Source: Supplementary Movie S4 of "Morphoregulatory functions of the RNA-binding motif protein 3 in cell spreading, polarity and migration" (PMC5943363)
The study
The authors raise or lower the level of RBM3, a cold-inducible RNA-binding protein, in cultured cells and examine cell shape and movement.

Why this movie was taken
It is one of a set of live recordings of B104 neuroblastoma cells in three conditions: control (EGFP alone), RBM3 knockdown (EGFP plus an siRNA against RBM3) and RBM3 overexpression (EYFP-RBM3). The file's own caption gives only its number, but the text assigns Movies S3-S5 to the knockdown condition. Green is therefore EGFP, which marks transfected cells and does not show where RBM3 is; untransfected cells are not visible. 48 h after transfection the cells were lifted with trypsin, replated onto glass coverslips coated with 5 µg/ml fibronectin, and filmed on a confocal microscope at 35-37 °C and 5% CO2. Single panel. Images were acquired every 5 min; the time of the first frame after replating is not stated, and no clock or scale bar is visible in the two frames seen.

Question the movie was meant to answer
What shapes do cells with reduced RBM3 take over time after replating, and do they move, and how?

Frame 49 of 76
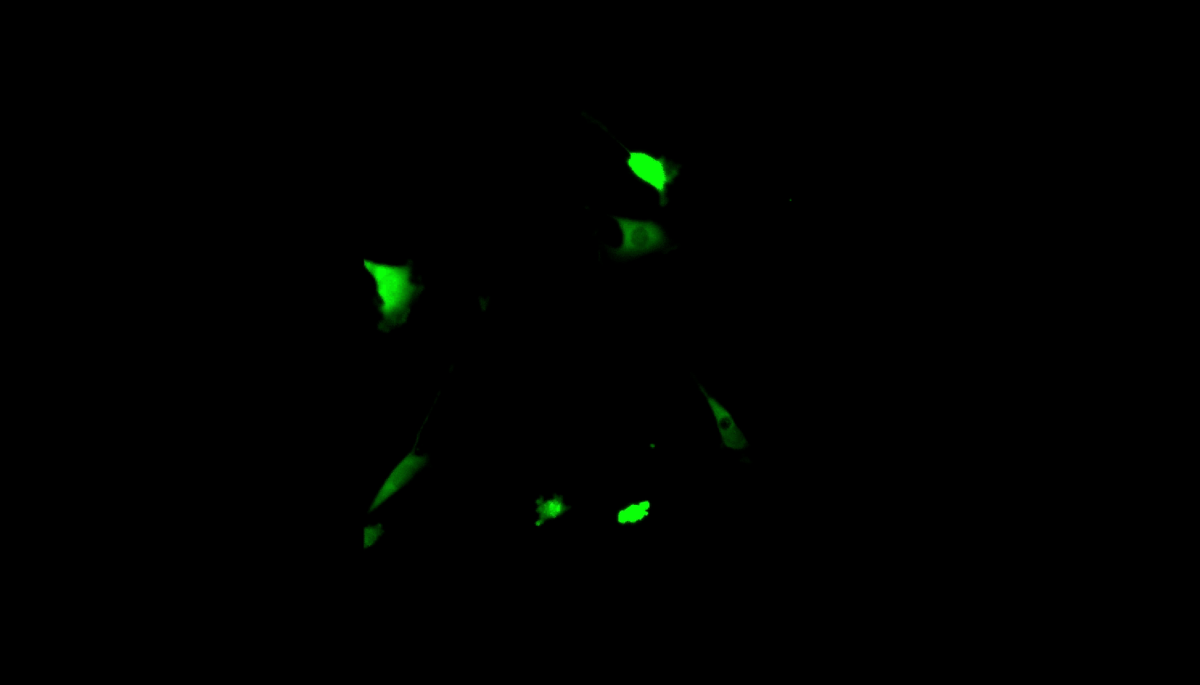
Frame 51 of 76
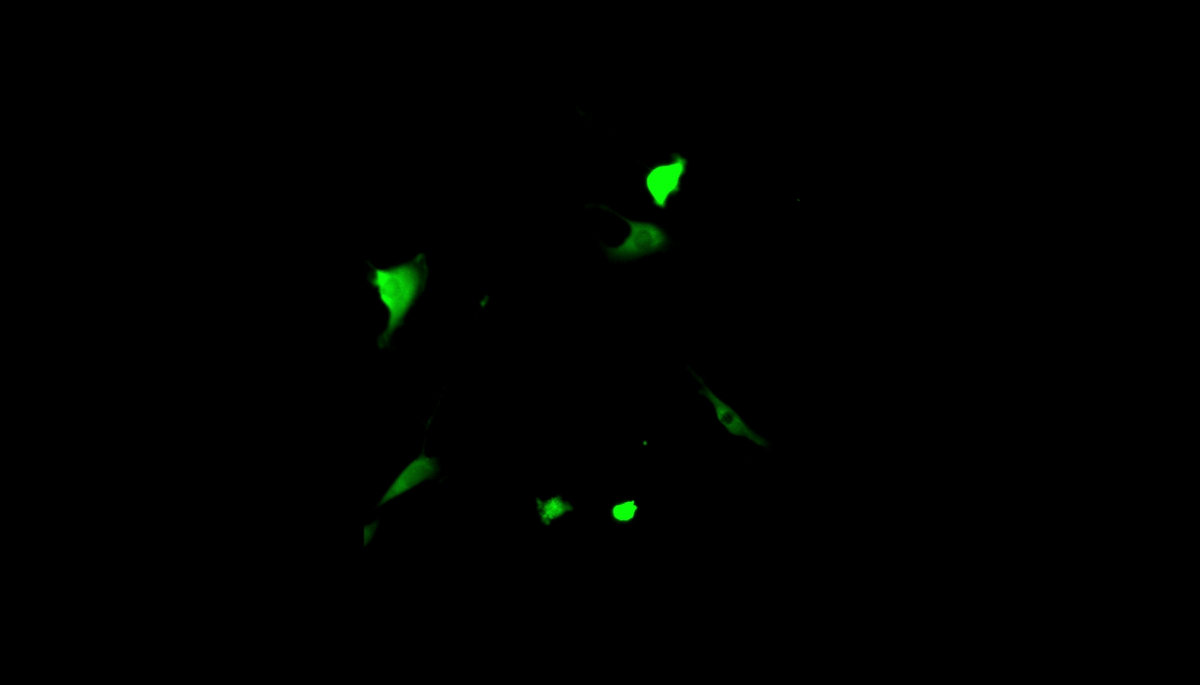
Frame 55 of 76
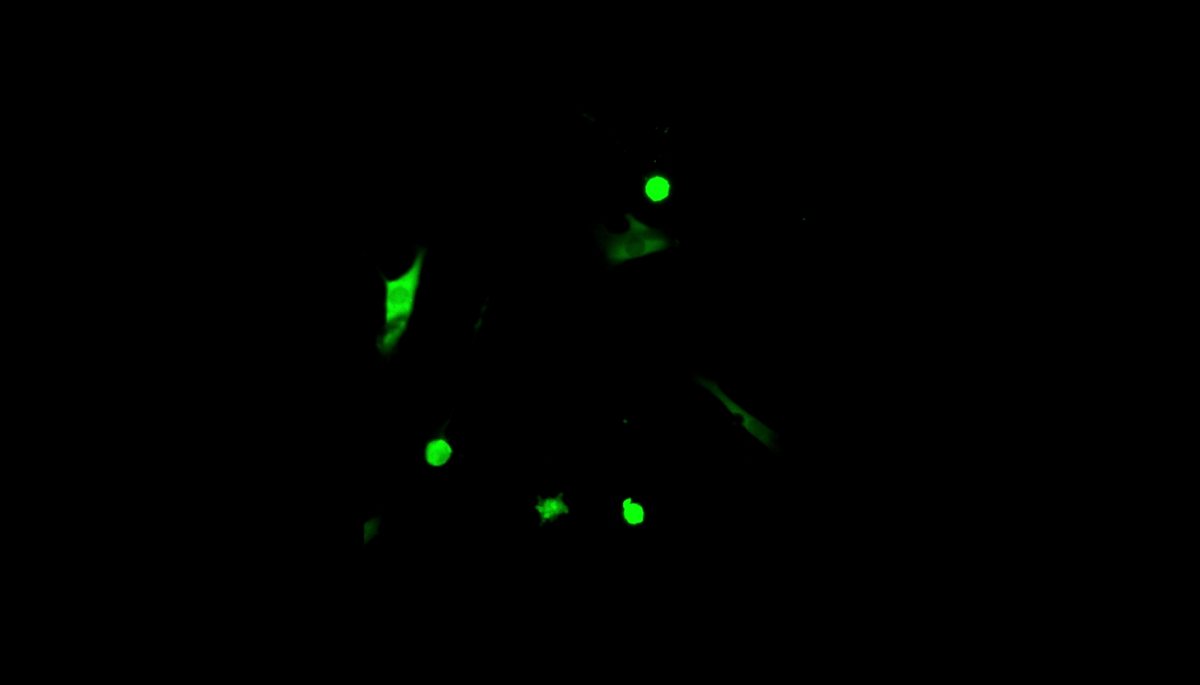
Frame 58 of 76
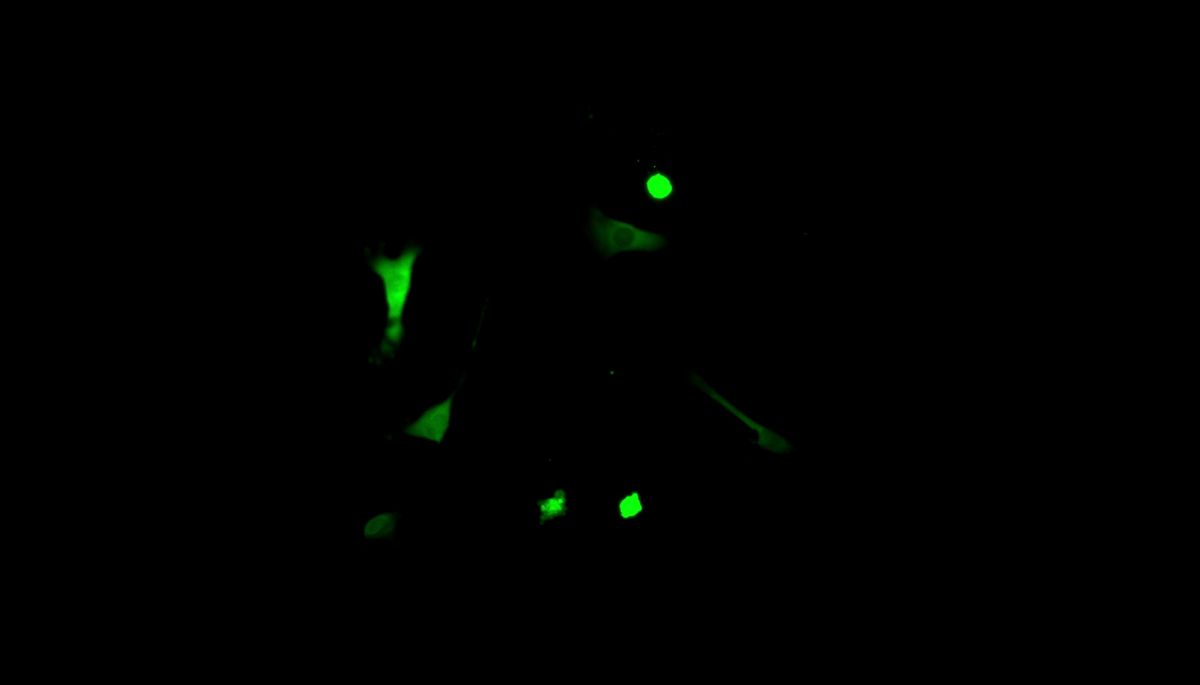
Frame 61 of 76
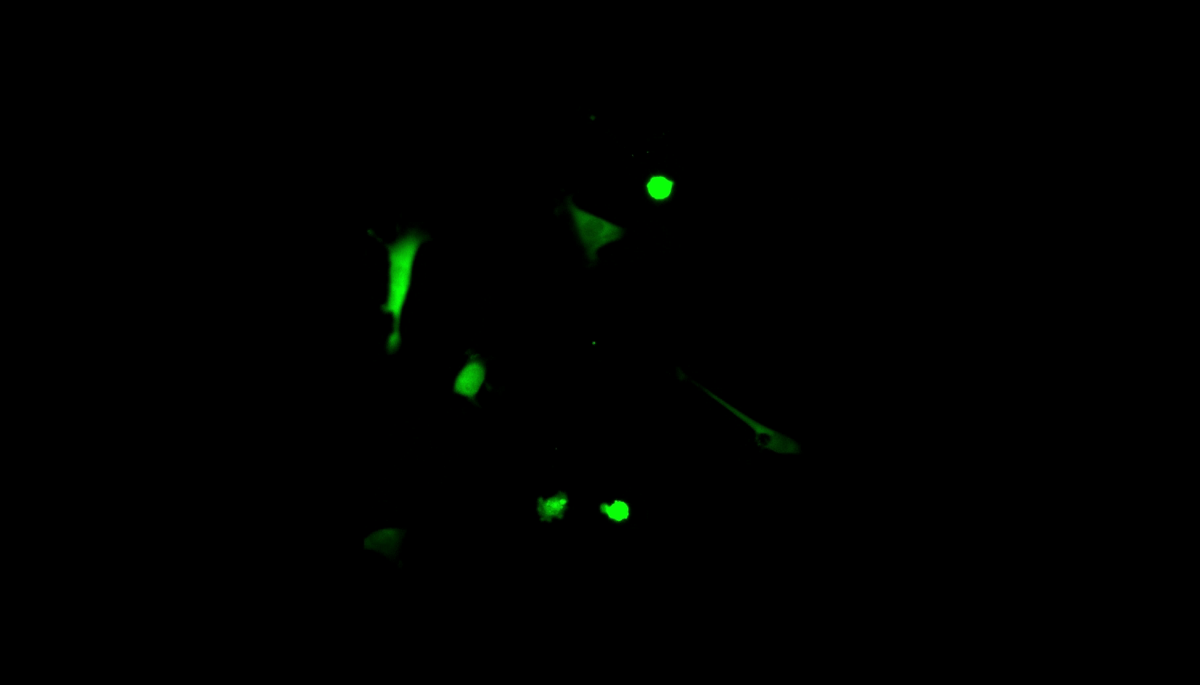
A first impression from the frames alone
An attached spindle becomes a sphere and re-spreads within about 10 minutes. The cell is elongated in frame 54, a smooth bright sphere with a thread in frame 55, and a triangle with a broad base in frame 56. Initial spreading after replating took other cells from about 10 minutes to about an hour, so re-spreading within one interval suggests that integrin contacts or retraction fibres were kept and contraction was a transient pulse. That differs from mitotic rounding, which normally lasts longer and ends in division. The uppermost cell rounded slightly earlier and never re-spread, so similar shapes led to different outcomes. The mechanism is inference.

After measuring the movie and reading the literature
Crawling cell's tail lets go; it snaps round
One stretched cell pulled in from its rear end, snapped into a ball roughly 20 µm further along within five minutes and spread again by the next picture, a jerky step that also occurs in cells with extra RBM3.

What cannot be tested comes first: the movie has no adhesion, force or RhoA readout and one frame per five minutes, so the cause is inference. A link to RBM3 came out against the finding.

The observation is real. The lower-left spindle of frame 54 is a smooth ball in frame 55 and a spread triangle in frame 56. Circularity runs 0.43, 0.91, 0.68 and area recovers in one interval; the ball survives three thresholds. It is one cell with a continuous thread, and its neighbours do not jump.

The cell did not contract in place. Its centre moved 37 pixels, roughly 20 µm, along its former long axis; the median step is 3.2. The rear end advanced 53-56 pixels and the front 16-27. The upper thread stayed for three more frames. Six frames later the cell did it again along a new axis, less completely round, and re-spread by frame 62. A second cell shows a milder case at frames 38-39. So one-sided shortening holds in 3 of 3 clean S4 events from two cells. The uppermost cell is the contrast: at frame 52 both its ends drew in equally and it stayed round to the end. I read the first kind as a stretched cell whose rear grip fails, at about 75%. Since the body overshot its old front, passive recoil alone is probably not the whole story, and a contraction signal that triggers release remains possible.

Knockdown is not required. Overexpressing cells in S7 show three reviewed events, one of them a ball at every threshold; control S2 shows three one-sided retractions and no ball. One field each gives no rates. Fig S4 also says elongated bipolar cells are those where knockdown was inefficient, so this spindle may not lack RBM3. Initial spreading was too variable to make the re-spreading look special.

The paper reports elongated-to-round switching, not this quick recovery. Fig 3e is captioned S5, but by eye it shows S4 frames 46, 66, 61, 56, 51; in that order the arrowed cell appears to re-elongate, which the movie does not show. The legends confirm S5 is a separate pair of cells.

Rear failure with an axial jump is known: slingshot migration, and the retraction-induced migration on glass which that paper cites. What remains new is one more example, in neuroblastoma cells, with near-complete rounding. Interest is modest.

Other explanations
1. Contraction pulse (RhoA or calcium) that triggers the release (about 17%). For: the paper reports raised RhoA in knockdown; the uppermost cell did round symmetrically. Against: shortening is one-sided twice in this cell. Not excluded; no sensor, no fast frames.
2. Reversible mesenchymal-amoeboid switching as the paper proposes (about 6%). Against: smooth, unblebbed, one frame. The uppermost cell fits it better: compact from frame 53 to 76, circularity 0.89-0.97.
3. Mitotic rounding (about 1%): no daughters, repeat after 30 min.
4. Different cell or segmentation swap (about 1%): one cell, continuous thread and brightness, same at three thresholds.
5. Stage shift, focus or frame artefact (<1%): neighbours stay put.
RBM3 link: came out against. S7 overexpression shows it too, and rates cannot be compared with one field each. Also, Fig S4 says cells in which knockdown was inefficient become elongated and bipolar, so this spindle may not lack RBM3 at all; EGFP does not report it.
Speed argument of the first reader: weak. Initial spreading ranged from 753 to 1075 px in one interval in one cell to no spreading for 11 frames in another.

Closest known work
Nearest opened: PMC6414652 (passages), slingshot migration: stretched NIH3T3 cells suffer trailing-edge failure and jump along their axis. It also cites retraction-induced migration of chick fibroblasts on rigid glass, explained by elastic recoil after trailing-edge detachment. Same: stretch, rear failure, sudden axial translation. Differs: deformable fibres, another cell type. Left as new: only the example, a B104 neuroblastoma cell on glass collapsing to a near-sphere and re-spreading within one interval.
PMC11062138 (opened, passages): review of 1D migration and stick-slip friction; confined lanes. It cites Hennig 2020, which I tried (PMC6941913) and could not read.
PMC7463699 (opened, passages): replated fibroblasts on fibronectin, rear retraction and failed tail retraction; no snap to a ball in the passages read.
PMC10881163 (abstract only): fibroblasts show irregular, abrupt retractions of a narrow trailing edge.
PMC8017594 (abstract only): nucleokinetic neuroblastoma migration, a different jump.

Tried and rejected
Tracking for one-step shortening over 35% flagged 6 steps in S4, 4 in S2, 12 in S7; images of 16 of these were reviewed and all 22 were re-measured at three thresholds.
Went against or did not count: S4 24-25 loses its shortening at higher thresholds; S4 35-36 follows two overlapping cells separating (it gives +57 and +40 px at the higher thresholds, so it may be an earlier event in the same cell, not counted); S4 51-52 is symmetrical; S2 42-43 and S7 36-37 are breaks in thin cells; S7 37-38 and 68-69 are merges or splits; S7 55-56 is a fragment; S7 26-27 vanishes at higher thresholds and 32-33 at the highest. S7 42-43 at (791,307), 54-55 and 58-59 look one-sided but are weaker and not counted. The rear movement in S7 42-43 at (585,499) falls from 69 to 29 px with threshold.
Per-condition rates were not computed. Brightening as a signal was rejected (thickness, clipping). A folder for Movie S6 was in the sandbox but was not opened or used.

